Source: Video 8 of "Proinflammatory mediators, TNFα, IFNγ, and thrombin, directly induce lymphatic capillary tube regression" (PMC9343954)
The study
The authors grow human dermal lymphatic endothelial cells (LECs) as tube networks in 3D collagen or fibrin gels, in serum-free medium with five growth factors, and test how proinflammatory mediators and drug mixtures act on them.

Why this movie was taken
It is one of a series comparing drug mixtures. Networks were set up in collagen for 48 h with four drugs (FIST: forskolin, IBMX, SB239063, tubacin). The medium was then replaced with TNFα (10 ng/mL), IFNγ (10 ng/mL) and thrombin (1 µg/mL) plus FISTchSB2: forskolin, IBMX, SB239063, TCS HDAC6 20b (replacing tubacin), SB415286 and SB431542. Single panel, greyscale transmitted light, no fluorescent marker; 10x objective, stated interval 10 min, culture hours 48-72, shown at 12 frames/s. No clock, label or scale bar is visible in the two frames seen. Unsure: the match rests on file number, and the number of distinct frames (about 191) exceeds the roughly 145 expected.

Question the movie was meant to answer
What happens to the LEC network over these 24 h with the mediators and this drug mixture present?

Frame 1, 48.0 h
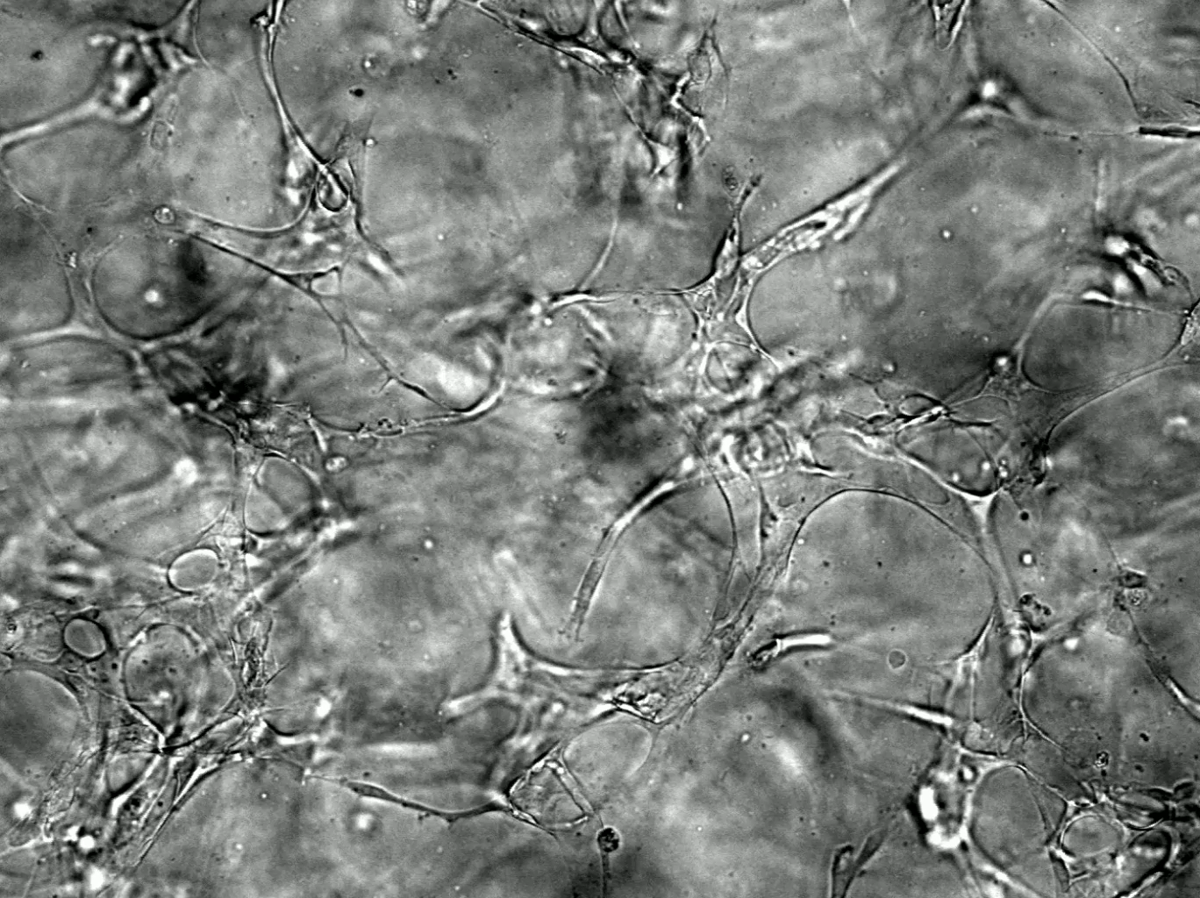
Lymphatic endothelial cells have assembled into a branched network inside the collagen gel. Multicellular cords and thin single-cell processes meet at broad junctions, and the smooth, concave edges around the gel-filled gaps suggest cells spread under tension and anchored to their neighbours and matrix. Some thicker segments have paired parallel borders and may be tubes, but transmitted light cannot prove a lumen. Fine spikes along several cords are probably protrusions probing the collagen. Only a few compact, dark, granular bodies look like dying cells or debris, so the network starts largely intact, with some free-ending branches.

Such networks persist while microtubules and cell junctions balance actomyosin contraction. In other endothelial work, TNFα and IFNγ drive inflammatory signalling and weaken junctions, while thrombin activates RhoA through PAR1, favouring retraction. Opposing this, forskolin and IBMX raise cAMP, which generally restrains RhoA and strengthens junctions; SB239063 blocks p38; TCS HDAC6 20b inhibits HDAC6, preserving tubulin acetylation; SB415286 inhibits GSK-3; and SB431542 blocks TGFβ type I receptors. The test is whether this combination holds the network against the mediators. Failure would appear as thinning, snapping cords and rounded cells; protection, as lasting connections, possibly with continued remodelling.

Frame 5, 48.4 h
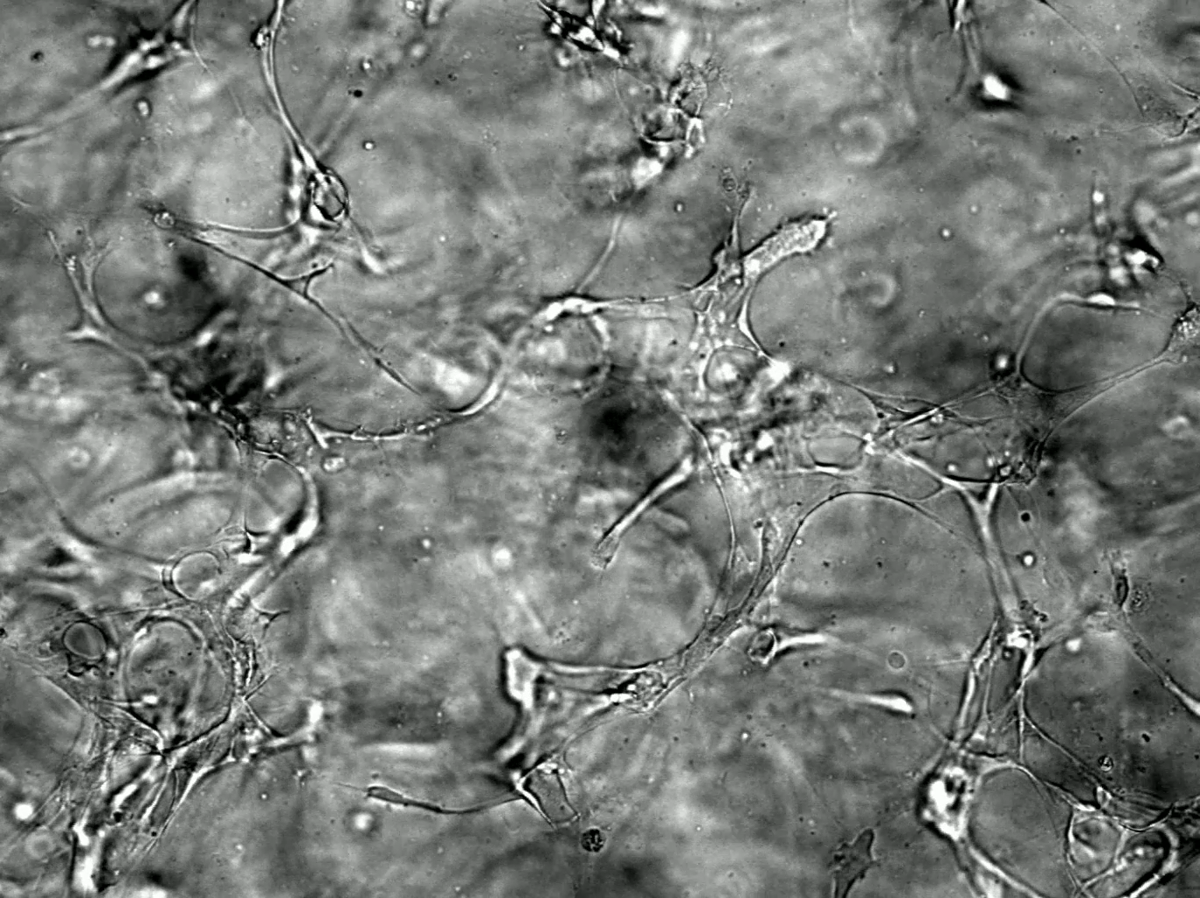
The network is retracting at its weakest links while its core holds. The clearest case is the spindle-shaped branch reaching from a central junction to a neighbouring node: its thin bridge gives way early, and the freed branch then shortens into a blunt, ruffled stump. The node cell on the other side compacts. Elsewhere, a free-ending branch withdraws toward its parent cord, a cord loses its far attachment, and an isolated process pulls back into a club shape. These free ends move toward the remaining junctions, as expected if actomyosin tension outweighs adhesion at single-cell contacts.

Losses within half an hour fit thrombin acting through PAR1 and RhoA, which opens endothelial monolayers within about 10 min in other work (PMC4254100), better than slower, transcription-dependent effects of TNFα and IFNγ. Loss of tubacin is an unlikely cause, because cells also retract in the first hour in the companion movie with the same mediators and tubacin kept. In the mediator-free companion most cords hold over this time, so the medium change alone probably explains little, though each comparison is one field. The thicker cords around the large gaps remain continuous, and widespread rounding is absent. The drug mixture has therefore not prevented early retraction; whether it limits or reverses it is still open.

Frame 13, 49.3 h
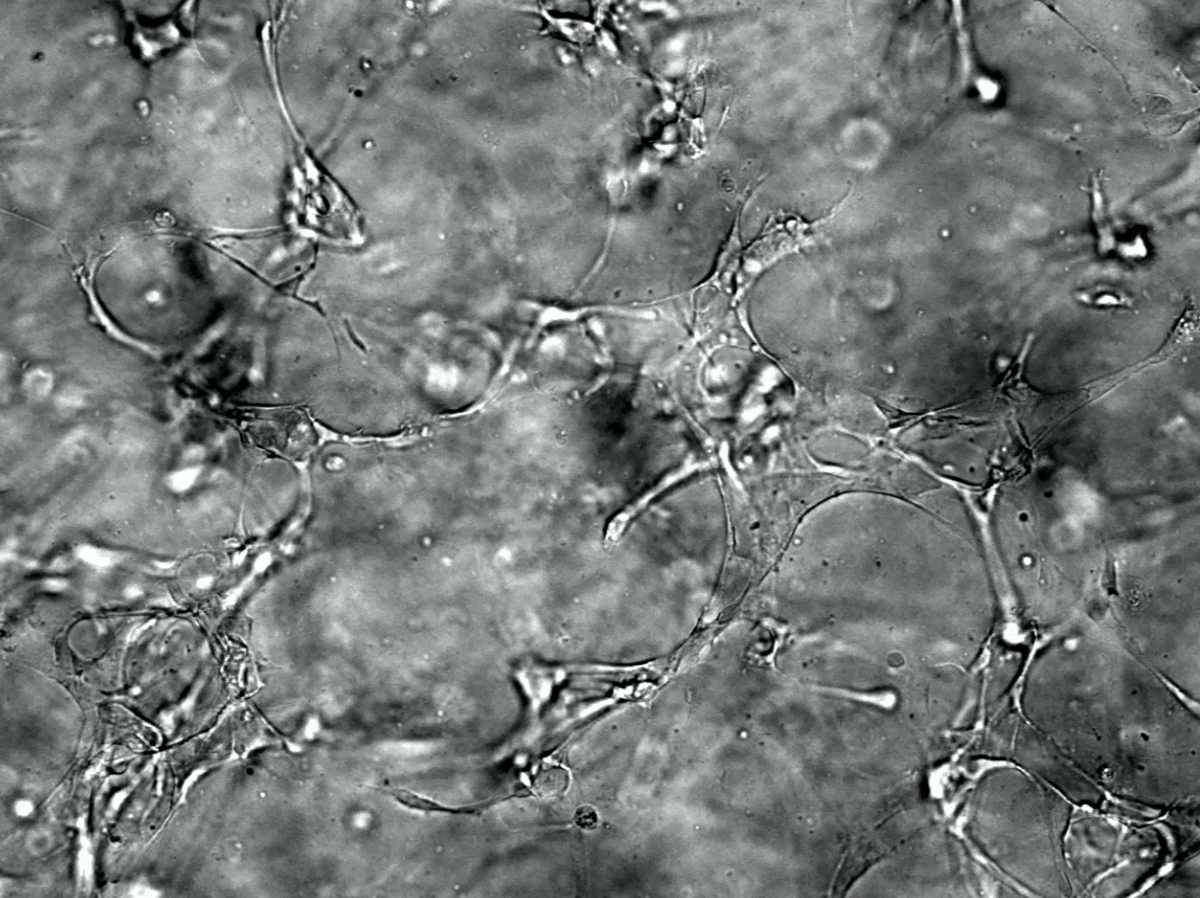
The network is moving from simple retraction to mixed remodelling: weak bridges still fail, but cells at the junctions are protruding again. Early in the interval, the arched process beside the right-hand junction disappears, leaving a compact spindle cell and a short stub, and a small isolated cell pulls in its side arm. The long diagonal bridge on the left shortens more gradually and ends with a detached-looking piece beyond its tip.

Meanwhile, the blunt stump at the central junction flattens and sends out fine, pointed processes. Below it, a thin sheet spreads between a strand and the adjoining cord, and the forked cell on the left now appears to border a closed loop. These changes suggest that contractility is easing enough for actin-driven spreading. In HUVEC monolayers, thrombin-induced leakiness peaks within 10 min and reverses over about an hour as cAMP and Rac1 activity rise (PMC4254100). Fading thrombin signalling could therefore explain the timing by itself, and raised cAMP may help, but the drugs' share cannot be read from this field. The main cords stay continuous, so early retraction looks partly reversible.

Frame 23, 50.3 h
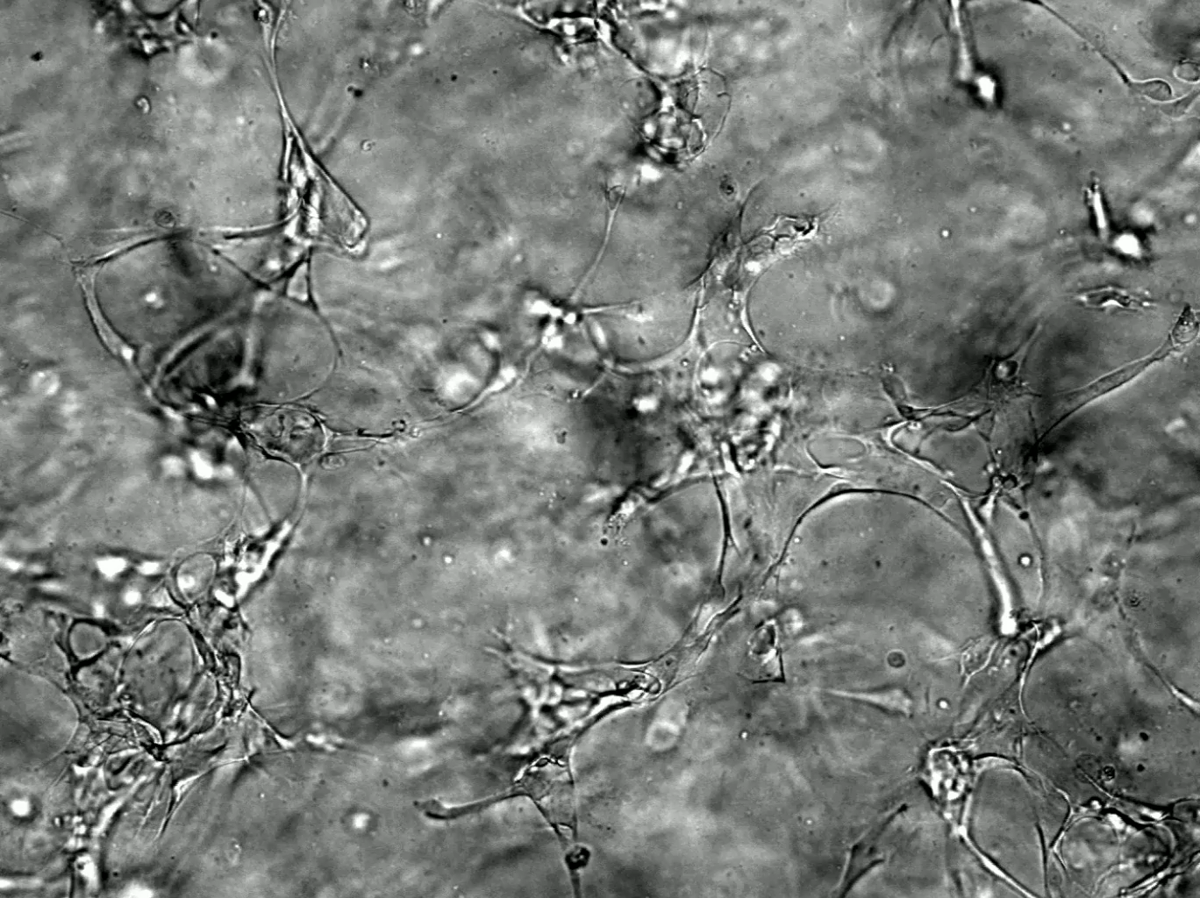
The cells are now mainly recovering from retraction, as several contracted ends spread again. The isolated club-shaped process opens into a flat, flared tip, the small spindle cell near the right-hand junction broadens and grows spikes, and the smooth, blunt branch below the central junction becomes ruffled. Near the lower central cord, a compact cell spreads into a triangle and extends a process to a dark granular body. This fits lower RhoA-driven contraction and renewed actin protrusion, probably through Rac; cAMP could favour that switch, but the movie cannot separate it from fading thrombin signalling.

Recovery is uneven. The cord between the left junction and the centre thins to a beaded strand, and a node along it compacts while its direct arm to the central junction gives way to a curved strand. On the left, the diagonal bridge disappears while an arched process closes off a gap, so connections are partly being rerouted. The main cords remain continuous.

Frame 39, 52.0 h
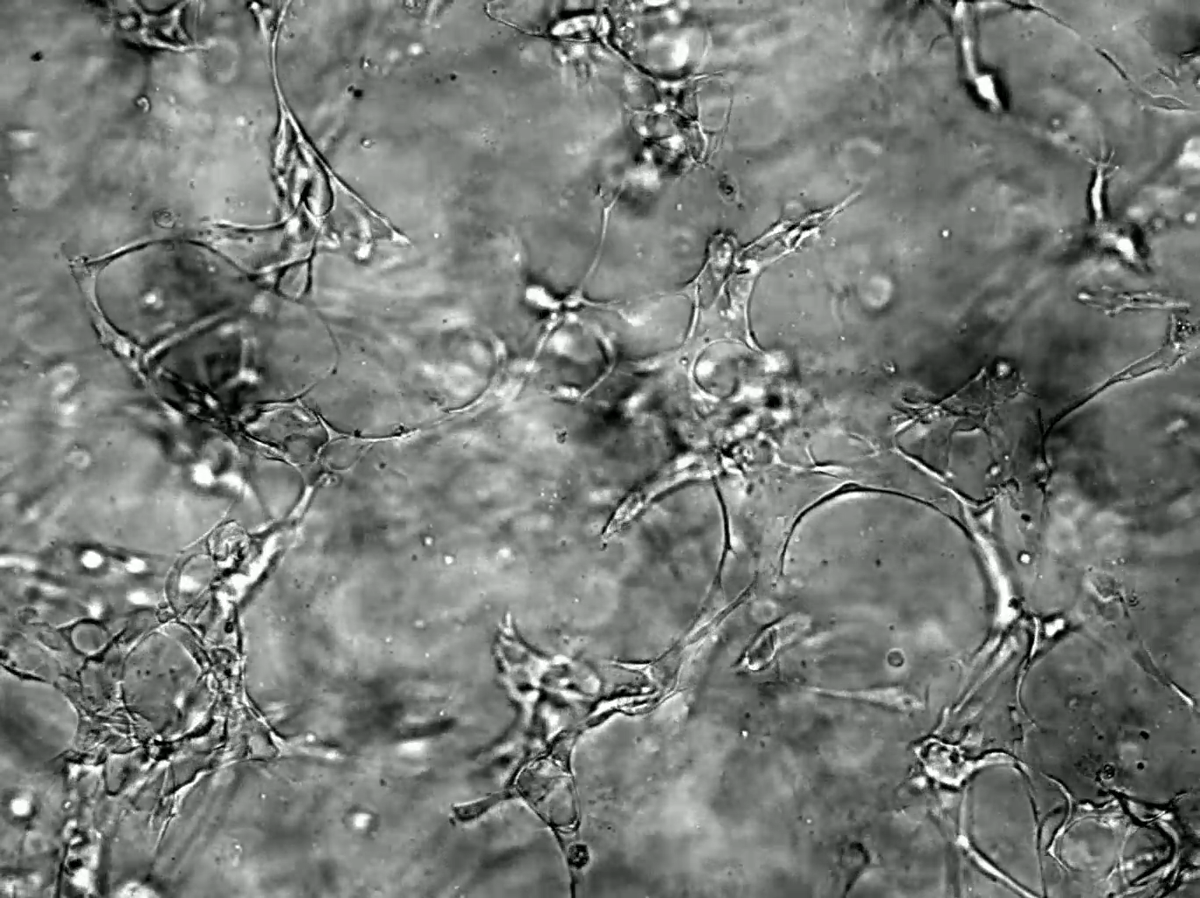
The network has moved from recovery toward consolidation, with its cells reinforcing connections as well as spreading. The beaded cord between the left junction and the centre, which looked close to failing, becomes a clearer, continuous arc, so that thinning did not lead to a break. Near the lower central cord, clustered cells gradually spread into a pointed sheet, and the triangular cell below opens into a loop bordering them. At lower right, lacy protrusions below a node give way to several taut strands reaching the next cell.

Free ends also lengthen: the ruffled branch below the central junction becomes slender and pointed, and the branch above it extends a long tip. This polarised growth suggests Rac-driven actin protrusion supported by microtubules, which HDAC6 and GSK-3 inhibition could plausibly favour, though neither is measured here.

Tension remains. The cord right of the right-hand junction narrows and kinks, while an isolated spindle cell near the lower edge compacts. Some four hours in, remodelling outweighs loss, without general collapse.

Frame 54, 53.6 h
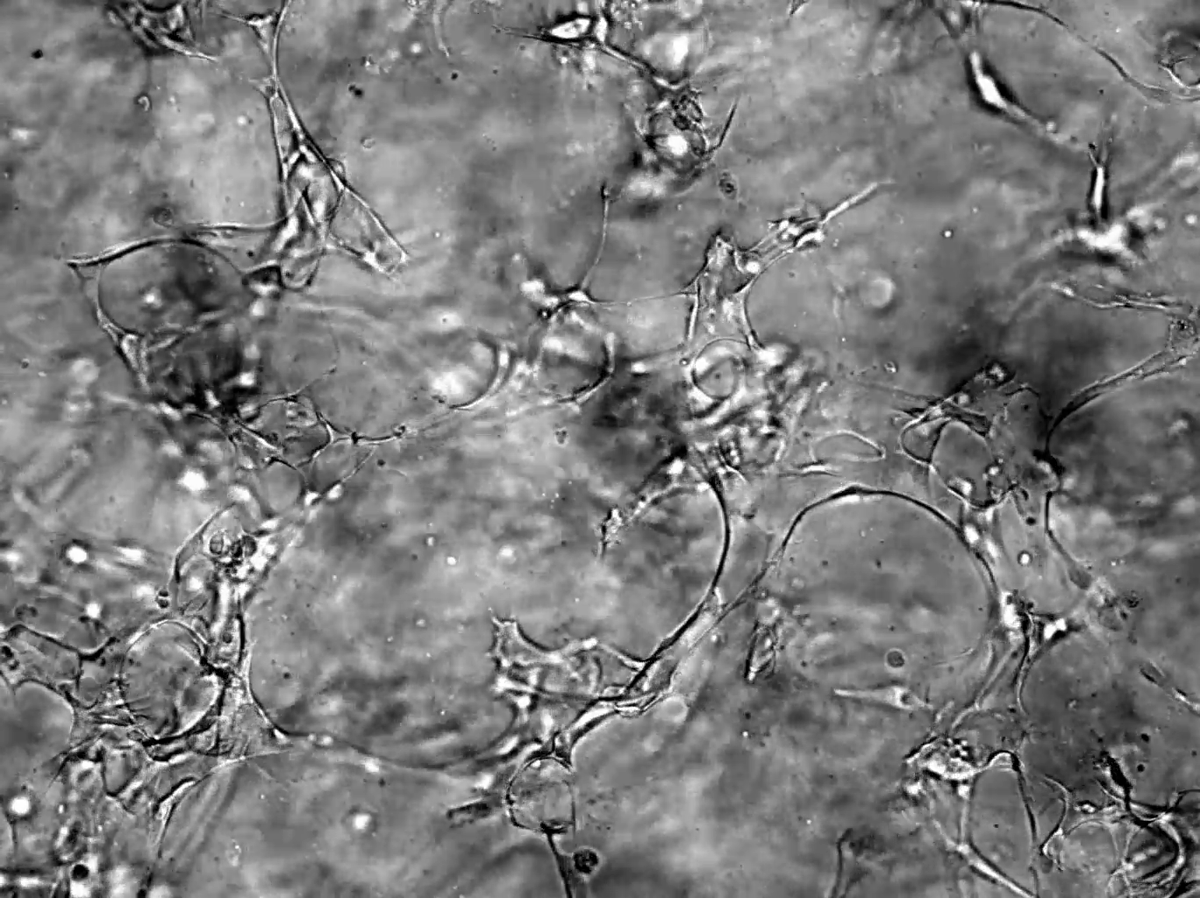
The network is now gaining connections as well as repairing old ones. A process from the lower-left cluster lengthens steadily across the gel until a thin strand appears to reach the cells by the lower central cord, outlining a large new loop. On the right, the cord that ended in a short tip now continues down toward the next cells, and at upper right a blunt stump sends a process toward a neighbouring spindle cell. The strand below the central junction joins the diagonal cord more firmly, thickening where they meet. Meeting of tips at cell-cell contacts would let tension pass through the network; cAMP-stabilised junctions could help these contacts last, though junction proteins are not seen here.

Not every link benefits. The branch below the central junction becomes thin and beaded, and the cord below the left junction fades, though focus may contribute. The arc between the left junction and the centre is also faint again, so its earlier reinforcement may not be lasting.

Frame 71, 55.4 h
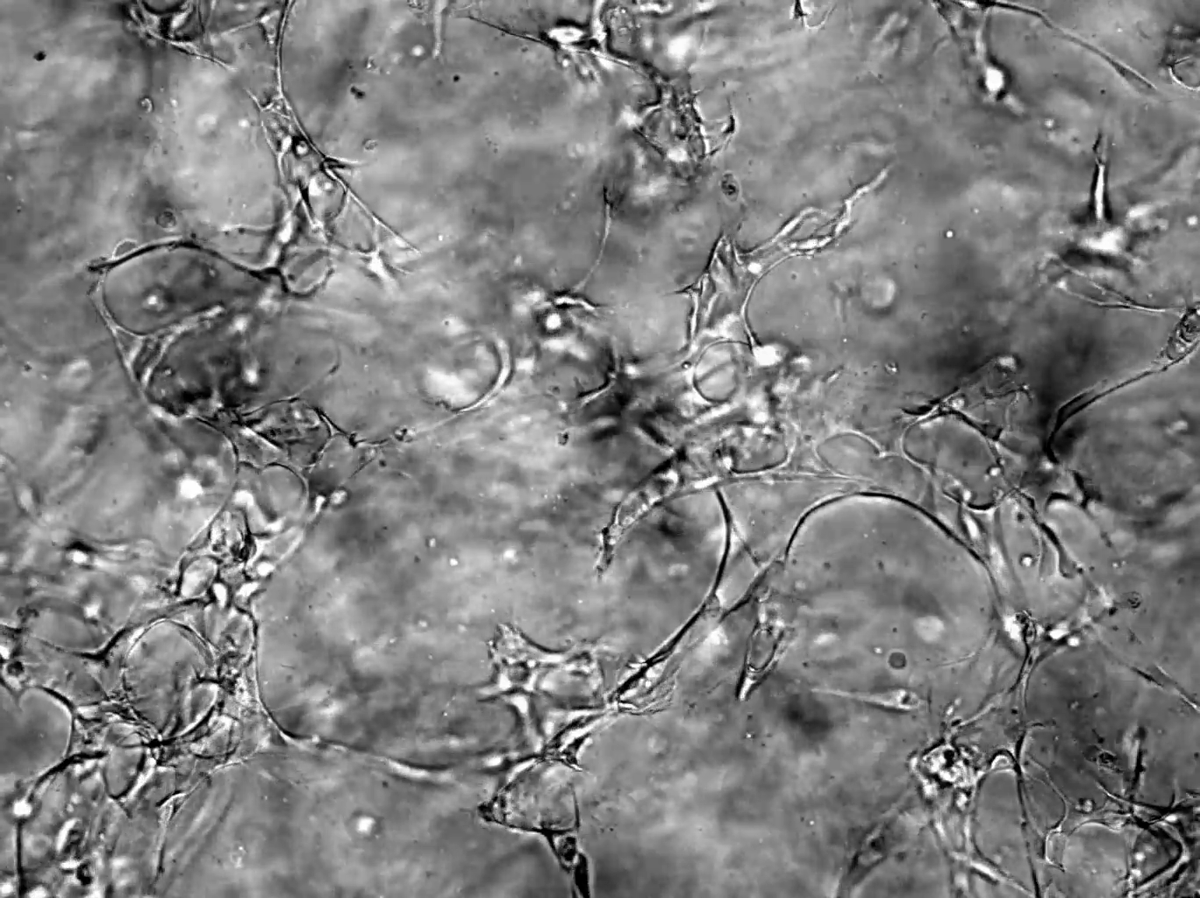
The network is exchanging fragile single-cell bridges for thicker connections. The fine thread between the upper central node and the central junction thins after 54.6 h and is no longer continuous, leaving short spikes on both sides; it may have broken or slipped out of the focal plane. The curved strand below that node shortens. At upper right, the spindle cell rounds up early and loses the process that pointed toward the stump. The continuation of the right-hand cord noted earlier also fails, so neither of those gains lasted. Residual actomyosin tension acting on small adhesions could explain these losses.

Elsewhere, links strengthen. The beaded branch below the central junction fills out, perhaps as cell bodies move along it, and a strand now runs from its base toward the right-hand loops. The bridge from the lower-left cluster thickens into a taut cord, supporting that earlier connection. The cord below the left junction is clear again, so its fading was probably focus. Strands recruiting cells or junctions seem to bear tension better, but the drugs' contribution remains untested here.

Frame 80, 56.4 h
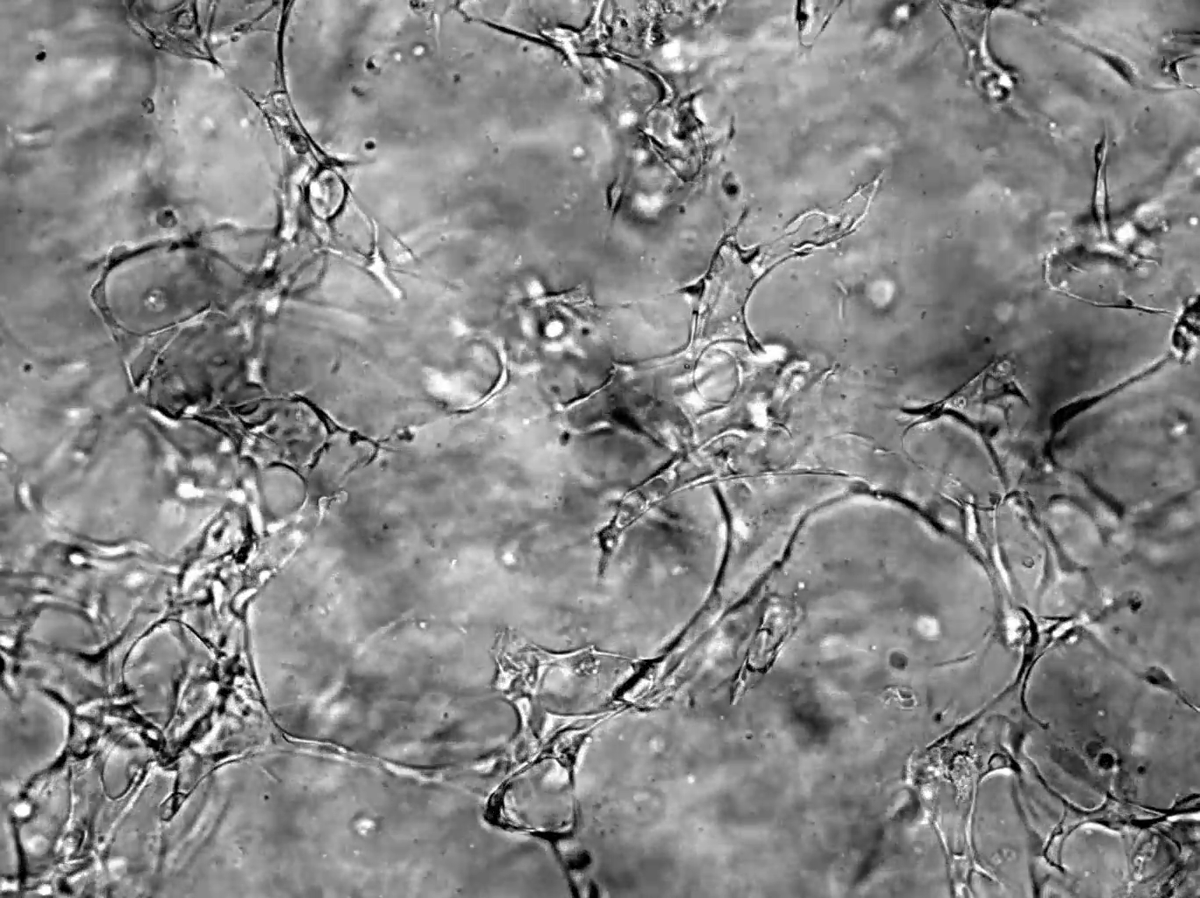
The network keeps its main cords and has barely remodelled in this hour. Nearly everything that differs appears in one step after 55.6 h, when the focal plane moves, so it shows other depths of the same cells more than movement. Before and after that step the architecture barely changes.

Several apparent events are therefore unsafe to read as biology. The bright, compact cell at lower right now looks flat and lacy, and the spindle cell near it becomes a faint granular outline in the same place, which fits the edge of the same cell better than death. The thread hanging toward the upper central node is faint, whereas a fine beaded one is now seen reaching from that node to the branch above the central junction, so the gap there may have been partly a matter of depth. Left of the central junction, cells show a smooth, concave border, as expected where actomyosin tension runs along cell-cell contacts, but when it formed cannot be told.

The lower-left bridge and the large loops hold at both depths. About eight hours in, this argues against progressive contraction of the framework.

